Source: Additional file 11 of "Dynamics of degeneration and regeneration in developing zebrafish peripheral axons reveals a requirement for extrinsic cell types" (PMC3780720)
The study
The authors cut the posterior lateral line (pLL) nerve of living, anaesthetised zebrafish larvae with a two-photon laser at about 3 days postfertilization, film the nerve, and test what Schwann cells, leukocytes and target sensory organs (neuromasts, containing hair cells) contribute.

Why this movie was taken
It appears to belong to the series filming the pLL nerve after the cut, in untreated larvae or in larvae with Schwann cells, hair cells or whole neuromasts removed. Which treatment was used here is not known. A single grey channel shows GFP, most likely neuroD::EGFP, which labels pLL axons; some larvae in the series also carry brn3c::GFP, which labels hair cells. Movies in this series are projections of confocal stacks, usually with a 20X objective and one frame every 20 min; neither is confirmed for this file. There is no printed clock or scale bar.

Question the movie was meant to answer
What happens to the pLL nerve on each side of the cut over time, and what path and speed does any new growth have?

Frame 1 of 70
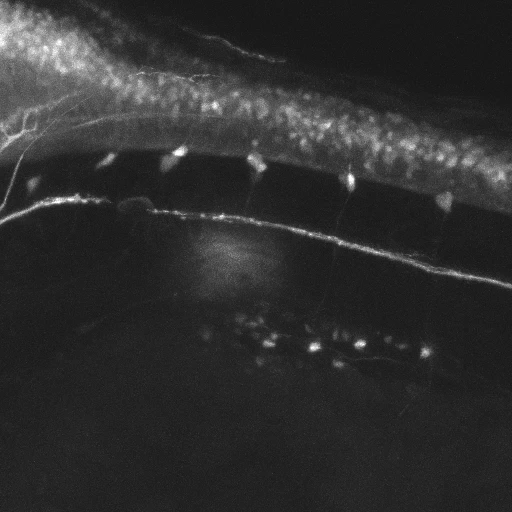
The posterior lateral line (pLL) nerve has just been cut, and the severed distal axons have not yet broken down. These sensory axons come from a ganglion behind the ear and normally carry hair-cell signals from the trunk neuromasts to the hindbrain. Assuming the head lies to the left, the stump on that side keeps its cell bodies, while the longer length toward the tail has lost them.

GFP, probably from neuroD::EGFP, also marks the spinal cord above the nerve. The segmentally spaced cells beneath the cord are most likely dorsal root ganglion neurons, whose fine peripheral axons descend across the nerve. The scattered ventral cells may be endocrine cells of the gut or pancreas. Schwann cells are unlabelled, so their presence cannot be judged.

The proximal stump ends abruptly at a short gap holding a faint ring, perhaps laser-damaged tissue. Beyond it the distal nerve is thin and slightly beaded near the wound, but continuous and bright farther out, as the close-up shows. That fits the lag before Wallerian degeneration, when cut axons stay intact until their self-destruction programme fragments them. The film will test when the distal axons fragment, and whether proximal axons sprout, cross the gap and follow the old path. Schwann cells are known to guide such regrowth.

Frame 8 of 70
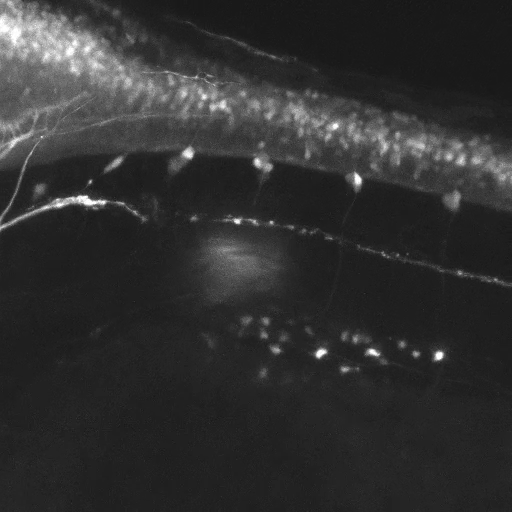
The severed distal axons have now entered Wallerian degeneration, while the proximal axons have begun to regrow. The distal nerve first swelled into beads while remaining continuous, then broke into fragments within the last two or so frames. Breakdown is most complete nearer the wound; toward the tail the nerve is dimmer but still more continuous, suggesting a wound-to-tail progression. The dorsal root ganglion axons crossing it survive, so bleaching or general toxicity is unlikely.

In other neurons, cut axons lose the NAD⁺-making enzyme NMNAT2, which activates SARM1, and the resulting energy failure and calcium entry dismantle the cytoskeleton. The lag followed by abrupt rupture fits that, though none of it is labelled here. Phagocytes may already be removing debris, as gaps are appearing.

The proximal stump has brightened and thickened, probably from transported material piling up, and a thin process now curves ventrally into the gap to the edge of the shrunken ring. It has not yet reached the distal fragments.

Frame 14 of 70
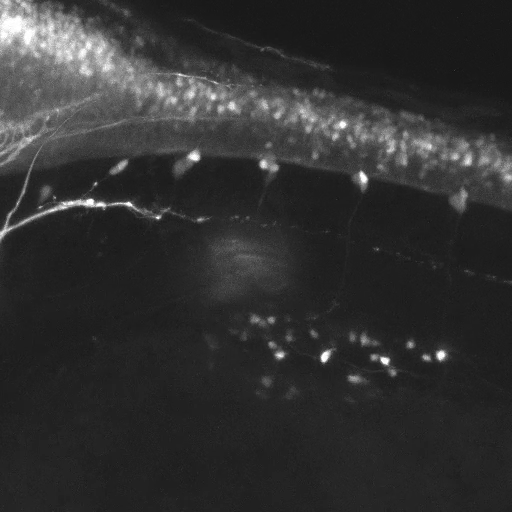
The regrowing axons have crossed the cut and rejoined the old nerve path. The leading processes first stalled at the injury site for about three frames, where they splayed into several fine branches, as growth cones often do when sampling a disrupted environment. In the last two frames one thin process straightened and spanned the rest of the gap to the first distal fragment. The bright spot there has stayed in place since about frame 7, so it is leftover debris rather than a growth cone. The trunk behind has thickened as the stump's swelling evened out, probably because stored membrane and cytoskeleton are feeding growth.

Meanwhile the tailward segment that was still continuous broke up by about frame 10, only one or two frames after the nerve near the wound, and is now a sparse row of dots. Breakage was therefore almost simultaneous over the stretch in view, with at most a slight wound-to-tail delay. Zebrafish trigeminal axons also fragment all at once after a lag [PMC7957880], whereas a single-axon film from this study shows breakdown running from tail to wound. Many fragments have vanished, probably engulfed by unlabelled phagocytes or Schwann cells. Growth is following the remaining debris before clearance is complete, consistent with a surviving Schwann-cell or tissue track, though none is labelled here.

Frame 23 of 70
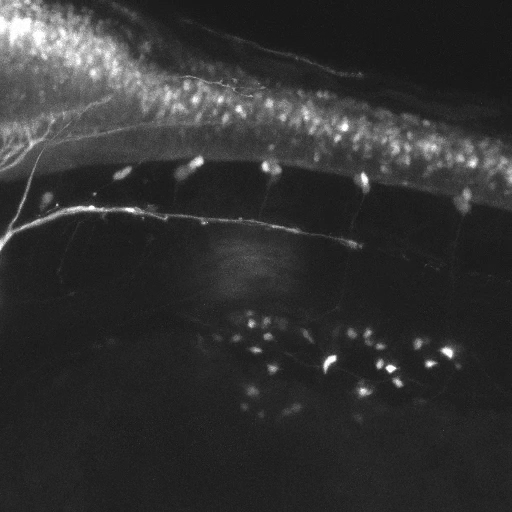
Having cleared the wound, the pLL axons now extend fast and nearly straight along the old nerve route. Their front advanced about two ganglion spacings in nine frames, with little of the branching seen at the cut, and now ends in a thickened tip, probably growth cones of several axons travelling together. A second, brighter front follows at roughly two-thirds of a ganglion spacing behind, so followers have probably joined the pioneers. The kink where the axons crossed the wound is shallower but still present.

Ahead of the front, the debris has faded to a few faint dots, yet the axons hold their course. A continuous trail of axon debris is therefore unlikely to be the guide; a surviving Schwann-cell track remains possible but unseen.

A fine process has also grown ventrally from the proximal nerve, either a pLL branch or a ganglion neuron's peripheral axon crossing it. A separate dorsal axon lengthened tailward more slowly, so growth is not confined to the cut nerve.

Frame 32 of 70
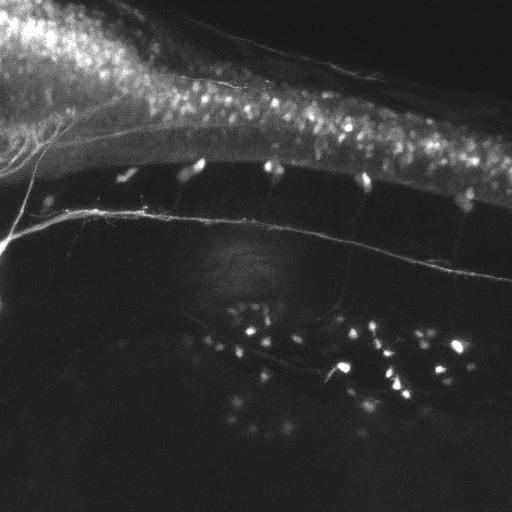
The leading pLL axons have continued along the old nerve route and left the imaged region at about frame 29 to 30, so the film can no longer show whether they reach neuromasts. They covered about one and a half ganglion spacings in only six frames, somewhat faster than before, and passed through the last debris dots without visible stalling or turning. Rapid growth on such an exact path suggests a permissive track, probably surviving Schwann cells, though they are unlabelled.

The second front trailed more slowly as a swelling with short side processes. It is probably a group of follower growth cones using the pioneers as a substrate. Behind it the trunk is smooth and even, while small sprouts persist near the old wound. One fine sprout has grown the wrong way, headward from the stump toward the nerve's central root, so not every injured axon found the tailward path.

The dorsal axon advanced only slightly, and the proximal nerve's fine ventral process appears shorter, perhaps from retraction. A ganglion neuron's peripheral axon crossing the nerve is clearer ventrally, either through growth or a shift in focus.

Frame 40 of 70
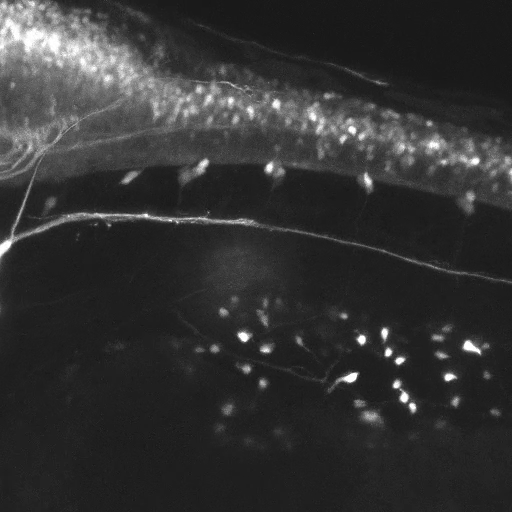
A later group of pLL axons is now probably growing along the regenerated nerve. The first followers left view at about frame 35. Behind them, the thick, bright part of the trunk, which had ended just beyond the old wound, advanced tailward by roughly one ganglion spacing in eight frames and now ends in a slightly splayed front, while the thinner pioneer bundle continues beyond it. This wave is slower than the pioneers were, at less than half their speed. Late-starting axons fasciculating with earlier ones would explain it, although transported material thickening existing axons is possible.

The first followers left a small tuft beside the bundle, near the tailmost ganglion neuron's crossing axon. It has stayed put, close to where the severed nerve carried a thin side strand in the opening frames, so it may mark an old branch point.

The nerve is tidying some of its stray growth: the proximal ventral process has dwindled to a few dots, and several sprouts at the old wound have gone, suggesting retraction or local fragmentation. The headward sprout still persists.

The ganglion neuron's ventral axon has faded again, favouring a focus shift over growth. Near the gut, a separate axon, perhaps vagal, shows a clearer, branched end beside a process-bearing endocrine-like cell, but contact between them cannot be established. The dorsal axon barely advanced.

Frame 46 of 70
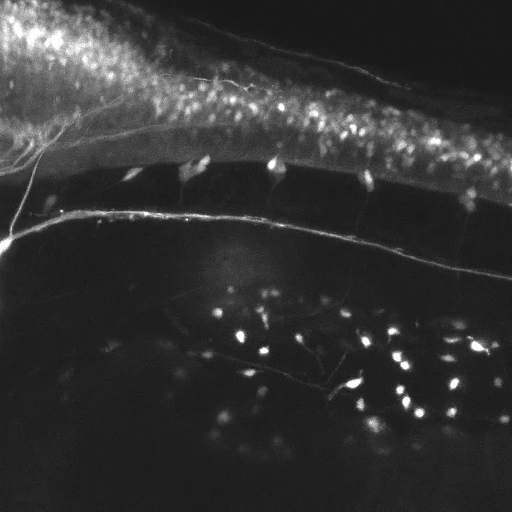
The regenerating pLL nerve is still adding axons, and the faster ones have outrun the slow front. The splayed end of the later wave moved only slightly and has stayed near one spot since about frame 42, while thinner axons emerged beyond it and brightened the pioneer bundle. Their leading swelling now lies roughly one and a half ganglion spacings past the frame-40 front, and over the last two frames it moved about as fast as the pioneers. The change of pace is therefore probably a change of axons rather than one front speeding up.

A second swelling follows it, and both carry short side processes, which makes late growth cones crawling along earlier axons more likely than transported material alone. Growing on other axons probably spares followers the stalling seen at the cut. The headward sprout near the stump has broken into a faint dotted line, so that misdirected branch is being lost.

The dorsal axon also advanced, by about a quarter of a ganglion spacing.

In the gut region, several endocrine-like cells changed shape: the one beside the presumed vagal axon extended a short second process, and others grew or reoriented fine processes. This points to ongoing local development, but any link to the injury is unknown.

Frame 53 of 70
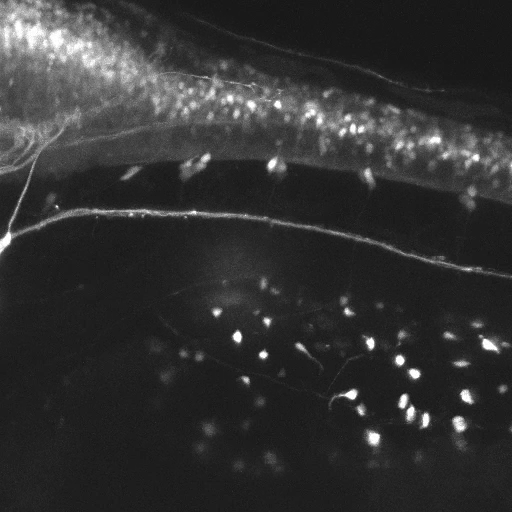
More follower axons are passing along the regenerated pLL nerve. Swellings with short side processes kept moving tailward, by roughly one ganglion spacing in seven frames if the rear one is tracked correctly. The leading one has probably left view, and the trunk behind is smoother and more uniform, with fewer dots and sprouts near the old wound. Staggered arrivals on one tract fit growth cones using earlier axons as a substrate.

The dorsal axon advanced about a third of a ganglion spacing, and a second axon over the spinal cord also lengthened, so slow growth continues in nerves that were not cut.

In the gut region, one branch of the presumed vagal axon extended, turned tailward toward an endocrine-like cell within about three frames, then stalled beside it. That could be target exploration, but a synapse is unproven. The short second process noted on the neighbouring cell was transient. Many gut cells shifted together tailward and ventrally, so gut movement or growth, rather than migration, probably explains their displacement.

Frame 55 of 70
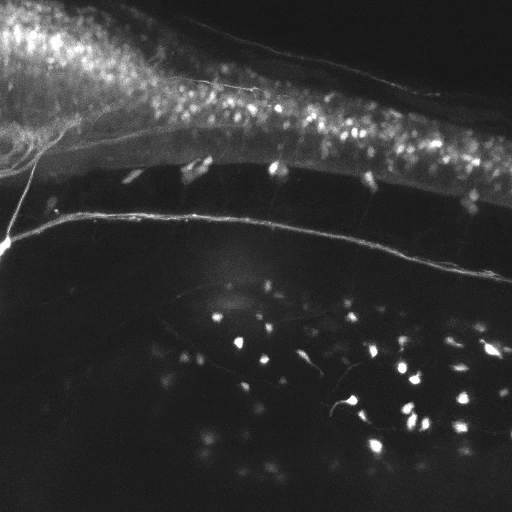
The regenerated pLL nerve is still carrying late axons tailward, probably as further followers. Within two frames the splayed swelling nearest the tail has moved up to the point where the nerve leaves view. It advanced about a fifth of a ganglion spacing if it is the same swelling, or about half if the rear one has replaced it, so its speed is unreliable. Just behind it, a fine strand runs beside the main bundle instead of within it, suggesting a follower not yet tightly fasciculated. Near the old wound the nerve is slightly smoother.

The uncut dorsal axon has paused, and the spinal cord axon's forward branches vanished in the last frame, through retraction or loss of focus.

In the gut region, a fine neurite stands out between the tapered endocrine-like cell just tailward of the process-bearing one and a small cluster of neighbouring cells. A faint neurite has run beneath that cluster since early in the film, so the cell probably only overlaps it. The presumed vagal branch dimmed without extending.

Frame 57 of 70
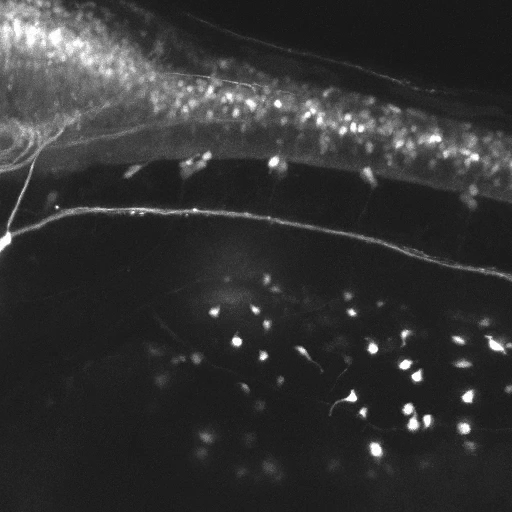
The regenerated pLL nerve is still carrying followers, and the splayed swelling nearest the tail has now left view. The loose strand behind it has apparently joined the main bundle, as expected if a follower zippers onto earlier axons by adhesion. A new splay with short side processes has appeared closer to the head, about a ganglion spacing short of where the nerve leaves view, and is probably another follower's front.

The dorsal axon has apparently ended its pause: a faint, thin tip extends about a third of a ganglion spacing farther tailward, mostly in the last frame. The spinal cord axon's forward process is visible again, so focus loss or brief retraction is likelier than permanent loss.

In the gut region, the presumed vagal branch no longer shows its tailward bend, through withdrawal or because the shifting gut carried that part out of focus. The tapered endocrine-like cell is compact again, with the fine neurite passing beside it, which supports two separate structures.

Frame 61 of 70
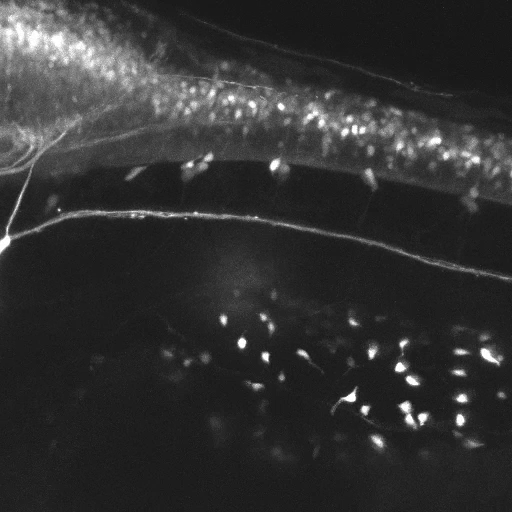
The regenerated pLL nerve is still being populated by late axons, but this follower front is moving more slowly. The splay with short side processes has shifted tailward by roughly a third to half a ganglion spacing in four frames, most of it in the first. Fine strands still separate from the main bundle there, so these axons have probably not fully zippered onto their predecessors. Its diffuse edge makes the speed approximate.

The dorsal axon has consolidated rather than advanced steadily: its brighter shaft reaches slightly farther, but the faint tip noted earlier has not persisted, suggesting exploratory extension followed by withdrawal. The spinal cord axon's bright portion has lengthened modestly.

In the gut region, the process-bearing cell has grown a short dorsal process that has lasted three frames, unlike its earlier transient one. The fine line above it shortened abruptly, perhaps through retraction or loss of focus. Neighbouring cells stretch and shift together, so gut movement during the scan could account for many of their shape changes.

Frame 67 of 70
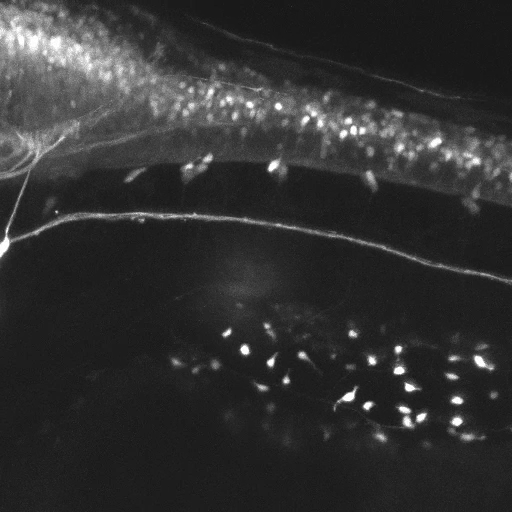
The regenerated pLL nerve is now consolidating more than it is advancing. The loose splay with side processes barely moved tailward, then narrowed almost into the bundle by the last frame, so its axons have probably zippered onto their predecessors. Because it thinned nearly in place, lateral filopodia or loose branches are also possible. Most small beads near the old wound have gone, with one small cluster persisting.

The dorsal axon resumed slow growth: its bright shaft reaches slightly farther tailward, with a faint tip beyond.

In the gut region, the fine neurite beneath the process-bearing cell is clearer up to the base of a small endocrine-like cluster from the first frames of the interval. A neurite has passed under these cells since early in the film, so this is probably better focus rather than new growth, and contact is unproven. The presumed vagal branch is again seen arching tailward to the nearby column of endocrine-like cells, so its earlier disappearance need not have been retraction. The process-bearing cell kept its dorsal process through the interval. Headward gut cells shifted tailward and tailward ones shifted headward, suggesting gut shortening rather than migration.

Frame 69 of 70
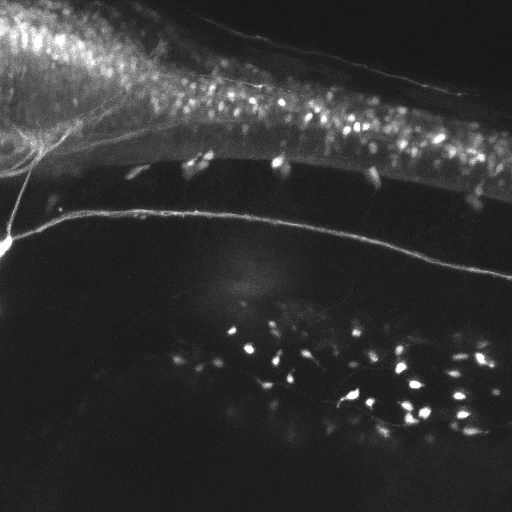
The regenerated pLL nerve has stayed in consolidation, with no new growth front in view. The last loose strands and side processes along its tailward half have merged into one smooth bundle, supporting fasciculation of late axons or withdrawal of lateral filopodia. The small bead cluster beside the old wound is still there, though fainter, so cleanup there is nearly finished. Continued growth beyond view cannot be excluded.

The dorsal axon has paused: its small tailward displacement matches that of the spinal cord and ganglia, so the larva drifted slightly.

In the gut region, the process-bearing cell lost its dorsal process over two frames while its ventral process remained. Its body now sits where that process began, so the cell either retracted it or drew its body into it. The neurite beneath the small endocrine-like cluster is still there; its long stay on this course shows a stable path past these cells, while a synapse remains unproven.

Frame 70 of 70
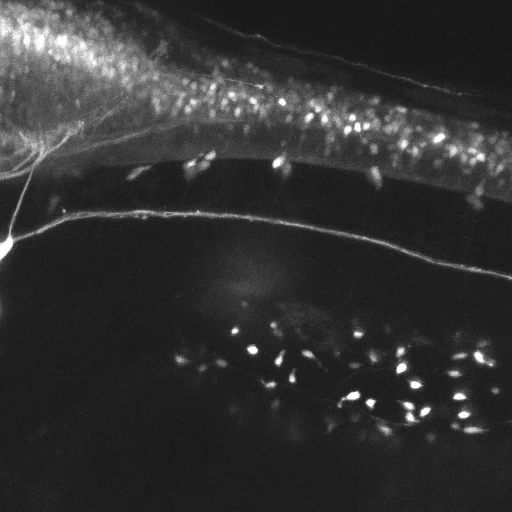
The regenerated pLL nerve ends the film in consolidation: its axons remain one smooth, continuous bundle from ganglion to the edge of view, with no new front. The faint bead cluster beside the old wound persists, so cleanup there is not quite complete. The dorsal axon has not advanced beyond the slight drift shared with the ganglia.

In the gut region, headward cells shifted tailward while tailward cells stayed nearly still, fitting local gut contraction better than migration. The process-bearing cell kept its ventral process, which now ends in a small knob, perhaps a retracting tip or a growth cone; one frame cannot distinguish them. The presumed vagal process still reaches the endocrine-like cluster.

Overall, the distal axons fragmented while proximal axons stalled at the cut, crossed it, sped up along the old route and were joined by followers. A surviving Schwann-cell track would explain that accuracy, but neither it nor neuromast reinnervation is shown here.

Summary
The posterior lateral line (pLL) nerve shows how sensory axons respond to being cut: parts severed from their cell bodies self-destruct, and attached stumps regrow. If frames are 20 min apart (unconfirmed), the film lasts about 23 h. The ganglion and its central projection at the nerve's headward end support the assumed orientation.

The severed axons stayed continuous at first, beaded, then fragmented at frames 7–10 (about 2–3 h), nearly together along the whole stretch in view. Proximal axons splayed at the wound, then crossed it around frames 12–14. They sped along the old route and left view at about frame 29 to 30 (9.5 h). A first group of followers left at about frame 35; later waves, probably more followers on pioneer axons, thickened the nerve until about frame 57. By frame 70 it was one smooth bundle, with stray sprouts gone, including one that had grown headward, and one faint bead cluster near the wound. Surviving Schwann cells probably guided regrowth and phagocytes probably removed debris, but neither is labelled.

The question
The movie answers this clearly within view, and partly overall. On the tail side, the nerve degenerated after a lag (frames 1–10) and its debris faded over the next hours; any wound-to-tail delay was only a frame or two. On the head side, axons persisted, stalled at the cut, crossed by frame 14 and followed nearly the original path (compare frames 1, 23 and 70). Pioneers advanced about two ganglion spacings in nine frames (14–23), then about 1.5 in six frames before leaving view. At the assumed interval, and taking a field of about 500 µm as stated for a sister film with similar ganglion spacing, that is roughly 50 and then 70 µm per hour. A later, thicker wave moved at less than half the pioneers' speed at first. In the film captioned as a leo1 mutant, by contrast, axons loop at the cut and cross only after about 7 h, so guidance here looks better preserved, although cuts differ. Treatment, guidance cells and neuromast reinnervation remain unresolved.

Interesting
1. An uncut axon above the spinal cord grew about 1.75 ganglion spacings tailward over the film, after allowing for drift, with pauses. It may be a developing dorsal lateral line branch following a migrating primordium. Growth is fairly certain; identity is a guess. Test by co-imaging claudinB-labelled primordium cells and ablating them.

2. Regrowth came in waves with different speeds. A small tuft and later side strands formed near the place where the original nerve carried a thin side strand, then disappeared or merged into the bundle. That spot may be an old branch point: in other work, follower axons leave the regenerating bundle at set points near neuromasts, hours after pioneers pass [PMC12848573]. The shared position is fairly certain; its meaning is a guess, as no neuromast is visible there. Test by labelling single followers together with neuromasts and Schwann cells.

3. More bright endocrine-like gut cells appeared between frames 1 and 53, and one repeatedly grew and lost processes near a presumed vagal axon, whose branches run past several of these cells. In mammals, some enteroendocrine cells extend processes and synapse with vagal neurons [PMC10662325]. Process changes are fairly certain; the rise in number may be a focus effect, and contact is unproven. Test with enteroendocrine, vagal and synaptic markers in uncut controls.

